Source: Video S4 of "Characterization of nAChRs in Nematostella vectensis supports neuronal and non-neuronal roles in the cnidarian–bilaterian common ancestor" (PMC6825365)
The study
The authors catalogue the acetylcholine receptors of this cnidarian, map where the genes are expressed, and film polyps given acetylcholine, nicotine or blocking drugs to score movements of the tentacles and body column.

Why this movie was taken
It belongs to the drug tests. Several polyps (3 months old in the matching dose series) lie in a depression slide after pretreatment with 10 mM mecamylamine, a nicotinic receptor antagonist; the stated pretreatment is 20 min. 10 mM acetylcholine is added during the movie, when the printed label appears; the protocol records 1 min of baseline first. Single panel, no fluorescent marker, 1× magnification, stated 4 frames per second; no clock or scale bar is visible in the frames supplied. Magenta and red arrows are the authors' pointers to example animals. The authors score tentacle contraction (shortening, as distinct from being pulled into the body), radial contraction (local inward pinching of the body column) and peristaltic waves (radial contractions travelling along it).

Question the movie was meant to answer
What do the tentacles and body columns of mecamylamine-pretreated polyps do before and after acetylcholine is added, and do individual animals differ?

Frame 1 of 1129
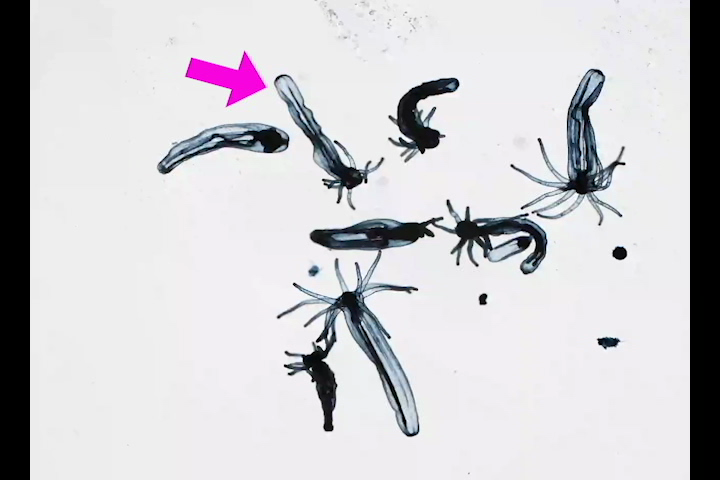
Each sea anemone polyp is a two-layered tube of epithelium around a water-filled gut, with a mouth ringed by hollow tentacles at one end and a rounded foot at the other. Muscle lies within the epithelia: longitudinal fibres shorten tentacles and column, with strong retractors in the mesenteries, the internal folds visible as dark lengthwise bands. Circular fibres pinch the column, and because the trapped water keeps its volume, squeezing one region stretches or inflates another. A diffuse nerve net coordinates these movements. Acetylcholine will test whether cholinergic signalling drives them, and mecamylamine whether nicotinic receptors are needed.

Before acetylcholine, the pretreated animals already differ. Two polyps hold long, slender, spread tentacles on extended, translucent columns, so the antagonist has not forced a general contraction. Others have shorter tentacles and dense, dark columns, probably because contracted tissue is thicker and blocks more light, though gut contents or body size could contribute. At the far left, one polyp shows no tentacles outside its body, consistent with withdrawal rather than tentacle contraction. The arrowed polyp's column is scalloped, suggesting local radial contractions; one frame cannot show whether they travel as peristalsis. These differences make each animal its own best baseline.

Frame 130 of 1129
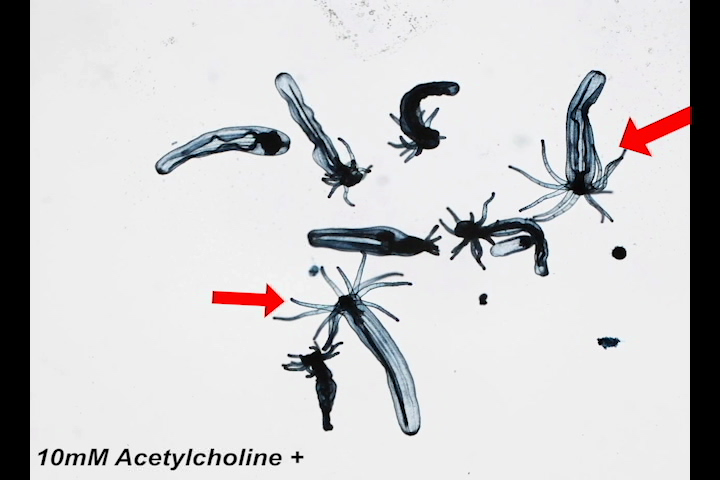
The mecamylamine-treated polyps stay active through the pre-acetylcholine period, so the antagonist has not paralysed their muscle or silenced the circuits that drive it. The two polyps now marked by red arrows keep their tentacles long and slender while these swing to new positions, probably by unequal longitudinal contraction around each tentacle. The curved central polyp swings a tentacle from alongside its column to outward, and its foot end unbends.

Columns change too. In the horizontal polyp the widest region shifts toward the tentacles as a narrower neck forms behind them; circular muscle pushing gut fluid could do this, as in slow peristalsis, though partial rolling is possible. The smallest polyp develops a waist below its tentacles. The magenta-arrowed column stays scalloped, but a travelling wave cannot be traced.

The far-left animal remains withdrawn. Acetylcholine is only now announced, so these movements are baseline; its test is whether the long tentacles shorten.

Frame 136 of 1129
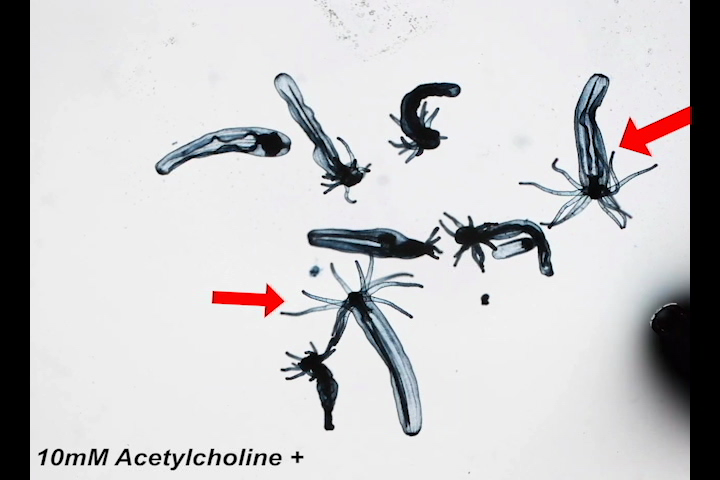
Acetylcholine is probably just entering the dish. A pipette tip now lies at the edge of the field, so receptors deeper in the tissue may have seen little of it. The file repeats each image, so its frame count is not a clock; if the 17 baseline images fill the protocol's minute, images are about 3.5 s apart. The nearest arrowed polyp's oral end and tentacles shift toward the tip, the farther arrowed polyp's oral end shifts less, loose particles are displaced, and the most distant polyps barely move. That gradient fits flow pushing compliant, fluid-filled tentacles better than muscle contraction. Both arrowed polyps keep long, thin tentacles and translucent columns, so neither shows tentacle contraction yet.

The curved central polyp differs: the tentacle it had swung outward kinks back toward the column, and by the end no longer projects. The retreat begins before the pipette is visible, so it is probably spontaneous bending or a response to the first water movement; shortening cannot be separated from folding over the column. No new column pinch or travelling wave appears, and the far-left animal stays withdrawn.

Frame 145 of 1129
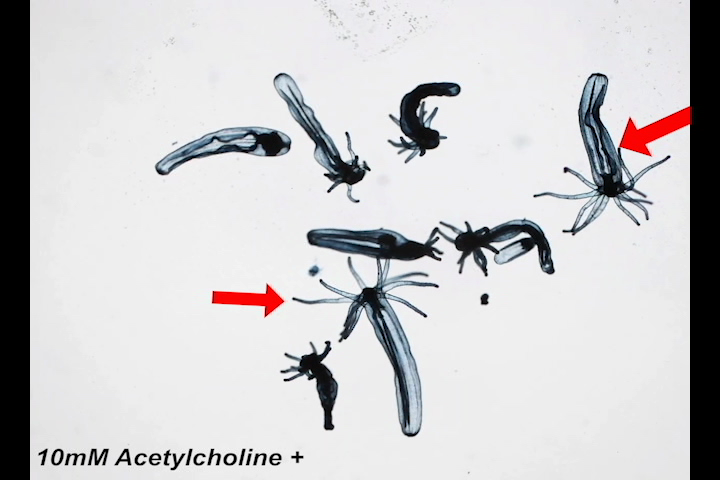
The arrowed polyps are being carried by moving water rather than contracting. In the very next image the pipette has gone, and both oral ends swing the same way, toward where it had been, while both feet stay nearly in place and the columns flex between. Spread tentacles catch more flow than a narrow column, so shared drag explains this better than two independent muscle responses. The arrowed polyp farther from the pipette now shifts about as far as the nearer one, while the distant upper-left animals hardly move.

Their tentacles keep roughly their former length and slenderness, so early exposure to acetylcholine has not visibly shortened them. That fits nicotinic block, but incomplete mixing and slow entry into the tissue could give the same result, so it is too soon to credit mecamylamine.

The curved polyp's oral end shifts slightly, with a tentacle now looped against its column. No new column pinch or travelling wave appears, and the far-left animal remains withdrawn.

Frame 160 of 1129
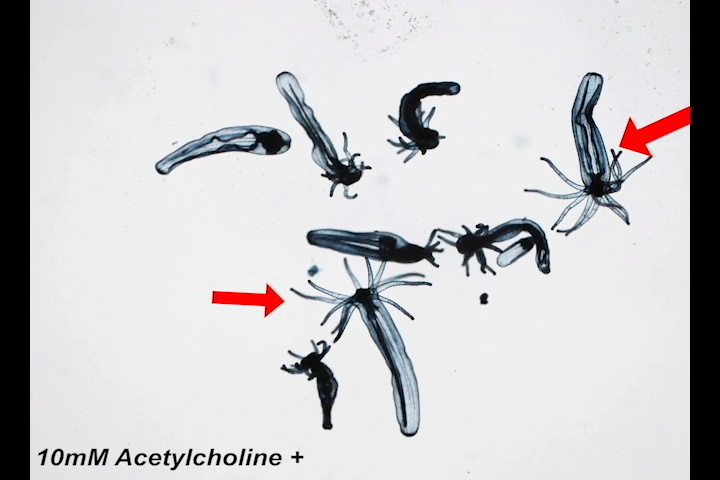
The two arrowed polyps still show no tentacle contraction three images after the pipette appeared, about 10 s if the baseline lasted its planned minute. Their oral ends now swing partway back: the nearer one's sideways shift has lost nearly half, and the other's begins to reverse. A displaced, fluid-filled column springing back as the flow fades explains this better than muscle contraction, because both animals reverse together and their feet stay nearly still.

Individual tentacles now move separately. In the nearer animal, tentacles on one side fold and cross beside the column while those opposite stay straight and long; the other arrowed polyp's bunched tentacles fan apart. Uneven longitudinal contraction could produce this, though lingering flow may contribute. The curved polyp's tentacle curls up above its column edge and two others separate, while a tentacle of the smallest polyp hooks inward. These look like bending more than shortening.

Nicotinic block is still plausible, but so is incomplete drug penetration. No travelling wave appears, and the far-left polyp stays withdrawn.

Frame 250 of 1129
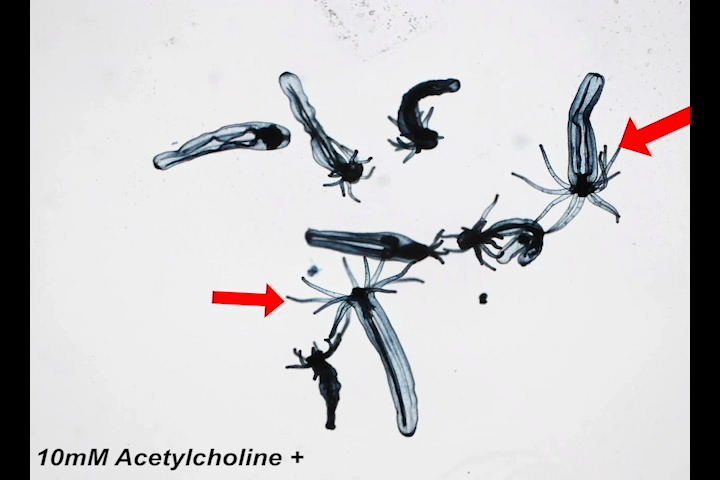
About a minute after acetylcholine arrived, on the time scale of a one-minute baseline, the arrowed polyps still have long, slender tentacles, so no sustained tentacle contraction has developed. In the authors' companion recording without mecamylamine, many crowns shorten within about four images of the announcement; here some fifteen have passed since the pipette. Poor delivery is becoming a weaker explanation, and nicotinic block a stronger one, although the two dishes held different animals. The arrowed polyps' tentacles change direction individually, and some look shorter where they bend or overlap.

The curved polyp shows that its muscle remains usable. One tentacle lies along the column, then swings out straight late in the interval, the opposite of a lasting contraction. Meanwhile its foot end curls inward, tightening the column into a hook, probably because longitudinal muscle shortens more on the inner side. An arrowed polyp's tentacle reaches this column as the curl tightens, so touch could contribute.

The smallest polyp's column becomes more lobed and the far-left column's outline more uneven, suggesting weak local radial contractions, but no pinch can be followed as peristalsis. The far-left animal remains withdrawn.

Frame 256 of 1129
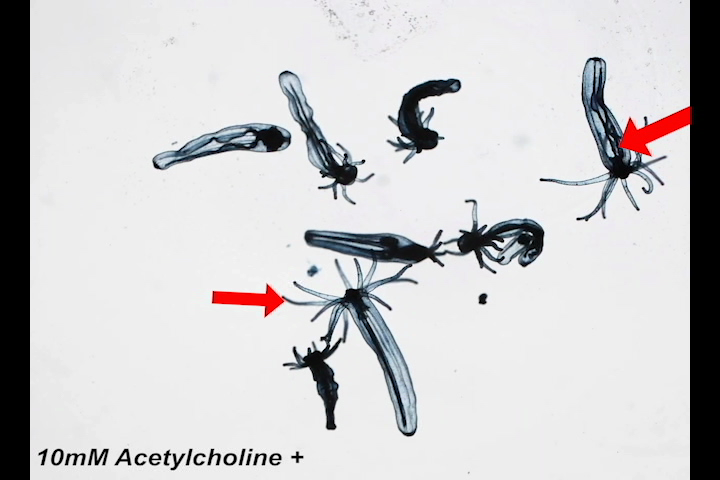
The right-hand arrowed polyp is carried aside almost as a stiff unit, probably by renewed water movement or handling rather than by an acetylcholine response. Its oral end had just drifted slightly the opposite way, and between one image and the next it swings widely. The foot moves too, while the column keeps its length and existing kink; muscle contraction should shorten or reshape it. Distant polyps shift only slightly. No pipette is visible, but several seconds may separate the images, so one could have come and gone unseen.

Its tentacles pull free of the curved polyp, whose column stays tightly hooked. That animal evidently needs no continuing contact to hold its bend, although earlier touch could still have contributed.

Both arrowed polyps keep long, slender tentacles, so sustained tentacle contraction is still absent. One displaced tentacle curls at its end, and the curved polyp's raised tentacle bends sharply near the tip, probably through local, one-sided longitudinal contraction. No travelling column pinch appears.

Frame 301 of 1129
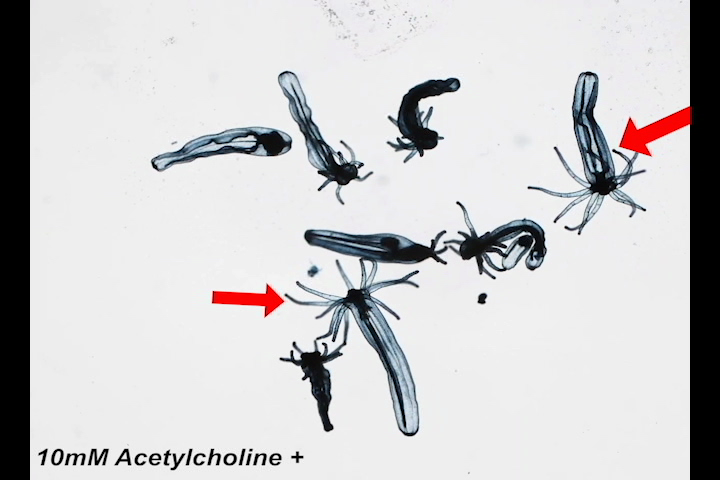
The right-hand arrowed polyp settles after its displacement and spreads its tentacles into an open, slender crown. Its oral end is first carried a little farther out, swings partway back over the next two or three images, and then stops short of where it began. That course fits a fading external push better than muscle contraction, and the column keeps its kink. The tentacle that had curled at its end straightens early, so that bend was local and reversible. Relaxation of one-sided longitudinal muscle, helped by fluid pressure inside the tentacle, could explain this, though fading flow may contribute.

More than a minute after acetylcholine arrived, on the one-minute-baseline scale, both arrowed polyps still lack sustained tentacle contraction, which continues to fit nicotinic block. The curved polyp's raised tentacle also loses its sharp tip bend and leans outward, while its column stays hooked and its foot-end folds separate slightly. The left arrowed column becomes faintly wavy, possibly from weak circular contraction, but no pinch travels along it. The far-left animal remains withdrawn.

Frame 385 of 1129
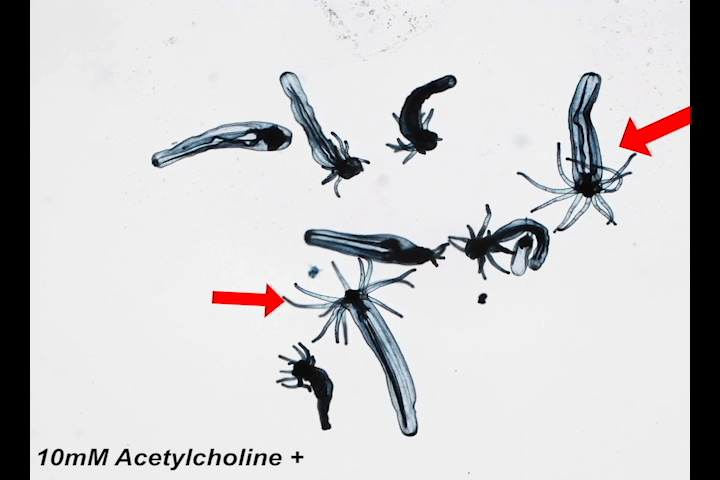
The smallest polyp bends its column, showing that roughly two minutes after acetylcholine arrived, on the one-minute-baseline scale, its muscle can still produce coordinated, one-sided movement. Its oral end turns away from the left arrowed polyp, mostly in the second half of this interval, and its tentacles sweep to the same side. Stronger longitudinal contraction on the inner side probably drives this. The arrowed polyp's tentacle had been reaching its crown and lies clear by the end, so touch may have triggered the turn.

The curved polyp's raised tentacle bends over, looks stubby, then straightens again on a different heading. That could be brief shortening or foreshortening, but it is reversible rather than lasting contraction. Late on, a tentacle of the horizontal polyp reaches one of the curved polyp's.

Both arrowed crowns keep long, slender tentacles; in the right-hand animal, several sweep back beside or across the column. This continues to fit nicotinic block with motility spared. The left arrowed column narrows slightly near its foot, possibly by weak radial contraction, but no pinch travels. The far-left polyp stays withdrawn.

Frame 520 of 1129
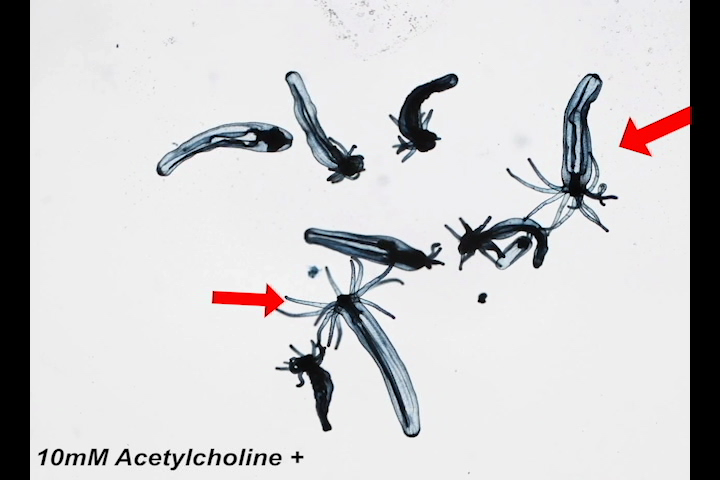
Tentacle muscle now shows clear local activity in the right-hand arrowed polyp, roughly three minutes after acetylcholine arrived on the one-minute-baseline scale. Late in this interval, tentacles on its outer side curl, loop and become darker and more compact, while others stay long, thin and translucent, some reaching the curved polyp. Strong longitudinal contraction probably drives this, though overlap exaggerates the shortening. Incomplete nicotinic block, another transmitter pathway or spontaneous activity could explain it; a crown-wide response is still absent.

The horizontal polyp's tentacles shorten just after meeting the curved polyp's, then partly lengthen again, so touch may set off a brief contraction.

The left arrowed crown remains long and mobile, with tentacles extending to two neighbours. The narrowing near its foot smooths out without travelling, so it was a local, reversible pinch rather than peristalsis. The polyp once marked by the magenta arrow folds its tentacles in around its mouth and its scalloped column smooths, and the far-left animal, still withdrawn, bends its foot end.

The translucent lobe beneath the curved polyp tilts away from the hooked end. It may be a separate small, withdrawn animal, which makes the earlier "foot-end folds" reading uncertain.

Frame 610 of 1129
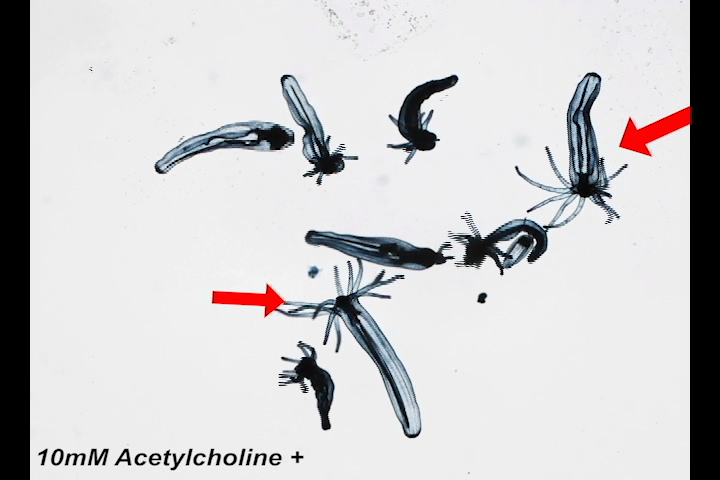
Nearly four minutes after acetylcholine arrived, on the one-minute-baseline scale, contraction in the right-hand arrowed polyp is reversing rather than spreading through the crown. The looped outer tentacle opens and several neighbours splay outward, although some stay dark and compact; longitudinal muscle is probably relaxing while fluid pressure re-extends them. The comb-like edges are mixed video fields, not tremor.

The magenta-marked polyp that had folded its tentacles inward also reopens its crown, mostly by the middle of the interval, while its oral end swings and its column looks slightly shorter. In the left arrowed animal, a tentacle draws back from the neighbouring column with a darker, thicker end, probably local shortening after contact. The horizontal polyp stretches a tentacle out to the curved polyp's crown. The smallest polyp turns its crown late, breaking contact with the left arrowed animal's tentacles.

Brief, local movements without lasting crown-wide contraction still fit nicotinic block with other motor pathways spared, but residual cholinergic signalling cannot be excluded. No column pinch travels, and the far-left animal remains withdrawn.

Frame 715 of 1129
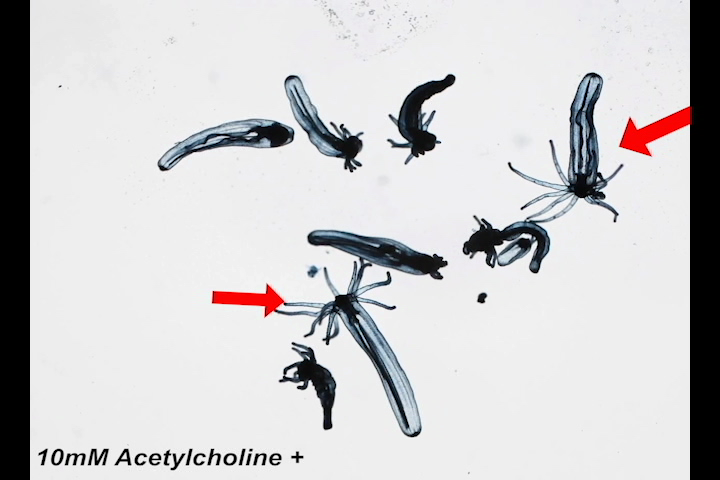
Tentacle contraction is now clear in two unmarked polyps, so responses differ between animals more than four minutes after acetylcholine arrived on the one-minute-baseline scale. The horizontal polyp first holds tentacles out toward the curved polyp, then curls and shortens them until only stubby, dark projections remain outside its mouth. The curved polyp's tentacles also become shorter and thicker, probably by longitudinal muscle contraction. This comes far later than the shortening in the authors' unblocked animals, which had largely re-extended by a comparable number of images, so it is not simply the usual prompt response. These neighbours' crowns had met, so contact could have triggered it; incomplete or slowly fading nicotinic block is another possibility.

Both arrowed crowns remain mostly long and slender. The left one hooks several tentacles near their tips without drawing the whole crown in, which still fits block of the acetylcholine response with local bending spared.

The curved polyp's foot end loosens from its hook and points away, while the magenta-marked polyp that had reopened its crown bends its column. The smallest polyp's stalk-like foot region stays narrow, as it has from the start, and no pinch can be followed as peristalsis.

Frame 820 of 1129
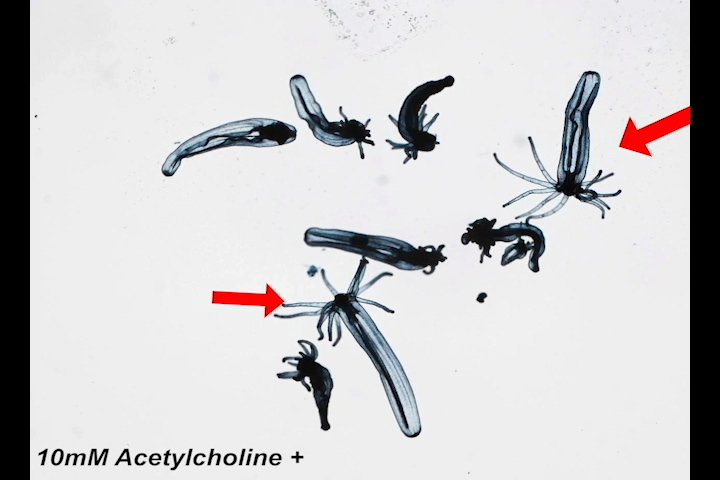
More than five minutes after acetylcholine arrived, on the one-minute-baseline scale, the unmarked animals diverge further. The horizontal polyp is reversing its contraction: short tentacles gradually reappear around its mouth and curl outward, though they remain far shorter than before, probably as longitudinal muscle relaxes and fluid pressure refills them. A dark mass in its gut starts moving footward, so its column is also shifting gut contents. The curved polyp instead keeps a dark, stubby crown, and its raised tentacles fold in late, so shared contact alone does not explain how long contraction lasts.

The magenta-marked polyp bends its column almost to a right angle, swinging its mouth toward the dark upper polyp, probably by one-sided longitudinal contraction; its tentacles now look shorter.

The translucent lobe beneath the curved polyp shrinks and darkens within the last two or three images, while the curved column barely changes. This strengthens the case for a separate small polyp contracting its own column muscle.

Both arrowed crowns keep long tentacles, still fitting nicotinic block. Several on the right animal's compact side extend, while two on the left animal converge beside the horizontal polyp. The still-withdrawn far-left animal bends its foot end behind a slight neck. No pinch can be followed along a column as peristalsis.

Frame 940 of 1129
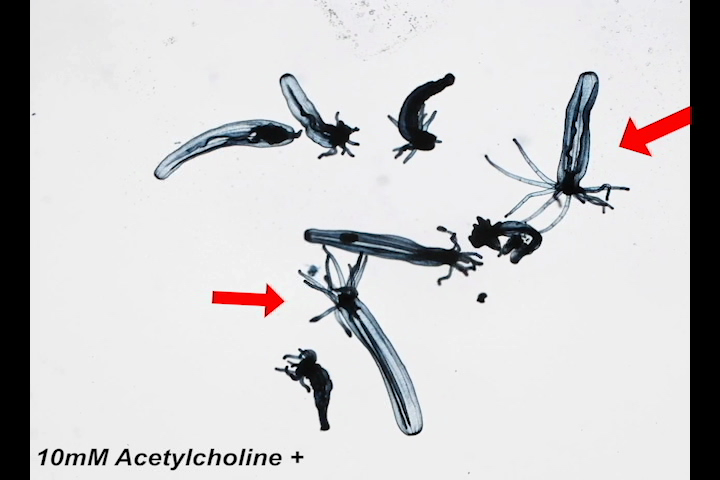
The horizontal polyp continues to recover from contraction, roughly six minutes after acetylcholine arrived on the one-minute-baseline scale. Its tentacles lengthen in steps and splay, while its column becomes longer and slimmer and its oral end advances toward the curved polyp. The dark gut mass shifts farther toward the foot. Longitudinal relaxation plus circular squeezing probably redistributes gut contents, but no discrete pinch can be followed as peristalsis.

The curved polyp keeps its stubby crown, and its foot end hooks inward again, so the two neighbours now differ sharply. The magenta-marked polyp partly unbends its column but keeps a ring of short, thick, dark tentacles, so it too has probably contracted its crown.

In the left arrowed animal, the tentacles on its outer side swing quickly toward the horizontal column late in the interval. Some look shorter with thicker tips, so partial contraction is possible, though overlap contributes. The right arrowed crown stays mostly long, with outer tentacles bent.

The far-left polyp loses its slight neck, and a small dark point appears at its mouth end and lengthens into a thin projection, probably a tentacle emerging from withdrawal. The smallest polyp's tentacles curl inward.

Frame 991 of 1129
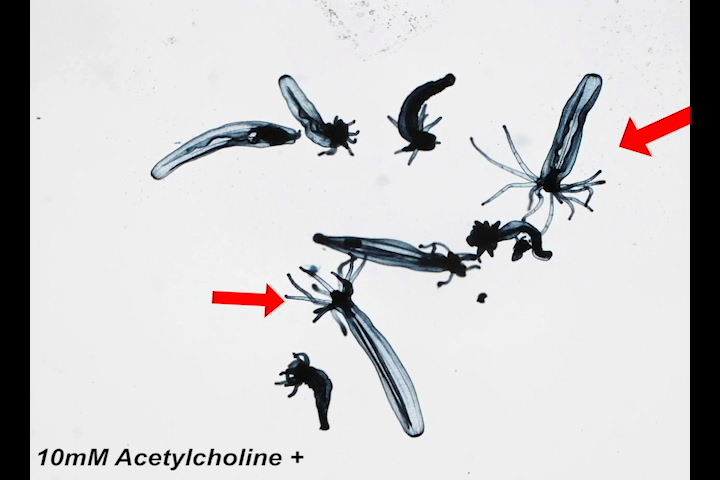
The curved polyp relaxes its column bend without relaxing its tentacles, so the two regions are controlled partly independently, between six and seven minutes after acetylcholine arrived on the one-minute-baseline scale. Its foot end swings out of the hook late in the interval, probably as inner longitudinal muscle relaxes or the opposite side contracts, while its tentacles stay stubby and radiate like a star. The dark lobe stays behind as the foot moves clear, further supporting a separate small animal.

The horizontal polyp's recovery falters. Its tentacles curl closer to the mouth beside the curved animal's crown, and its foot end gradually tapers and darkens. Local circular contraction probably narrows the foot, but the pinch does not travel along the column.

Both arrowed crowns stay largely extended. The right animal's outer tentacles uncurl and fan apart, then its oral end swings toward the curved polyp; drift may contribute. This still fits nicotinic block in these two animals. The magenta-marked polyp keeps its short, stubby crown. The far-left polyp's thin projection persists and curls beside its mouth, supporting the idea that a tentacle has emerged.

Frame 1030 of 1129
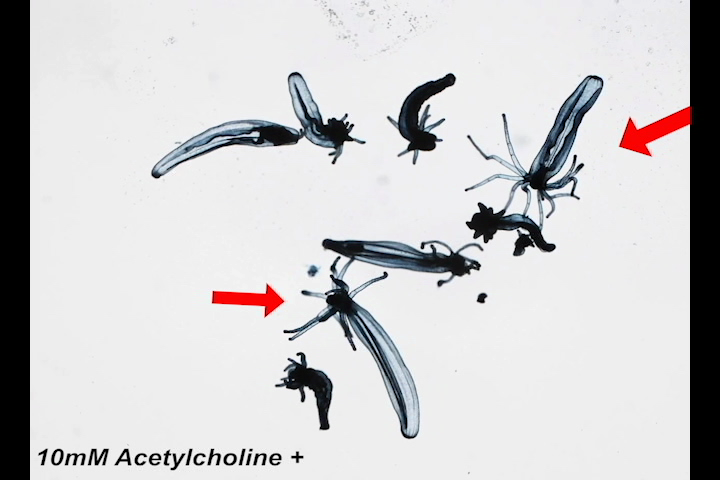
The left arrowed polyp re-aims its long tentacles without contracting its whole crown, about seven minutes after acetylcholine arrived on the one-minute-baseline scale. Two tentacles first loop together beside the horizontal polyp; one then swings free and straightens, while the outer group sweeps toward the smallest polyp. Longitudinal muscle probably shortens on one side of each tentacle and relaxes on the other. Some still look thick or short near the mouth, so weak local contraction or overlap remains possible.

The horizontal polyp's recovery resumes only in part: one tentacle arches out toward the curved animal, while those at the front stay short and its foot end stays narrow. The curved polyp keeps its star of stubby tentacles, the most complete and persistent contraction here, and the magenta-marked polyp shows a similar star with one or two longer tentacles. Such differences are compatible with unequal nicotinic block or different contact histories.

The right arrowed crown stays long; one tentacle develops a kink and its oral end drifts sideways. No column pinch travels. The far-left polyp keeps its thin tentacle out, now beside the magenta-marked polyp's column.

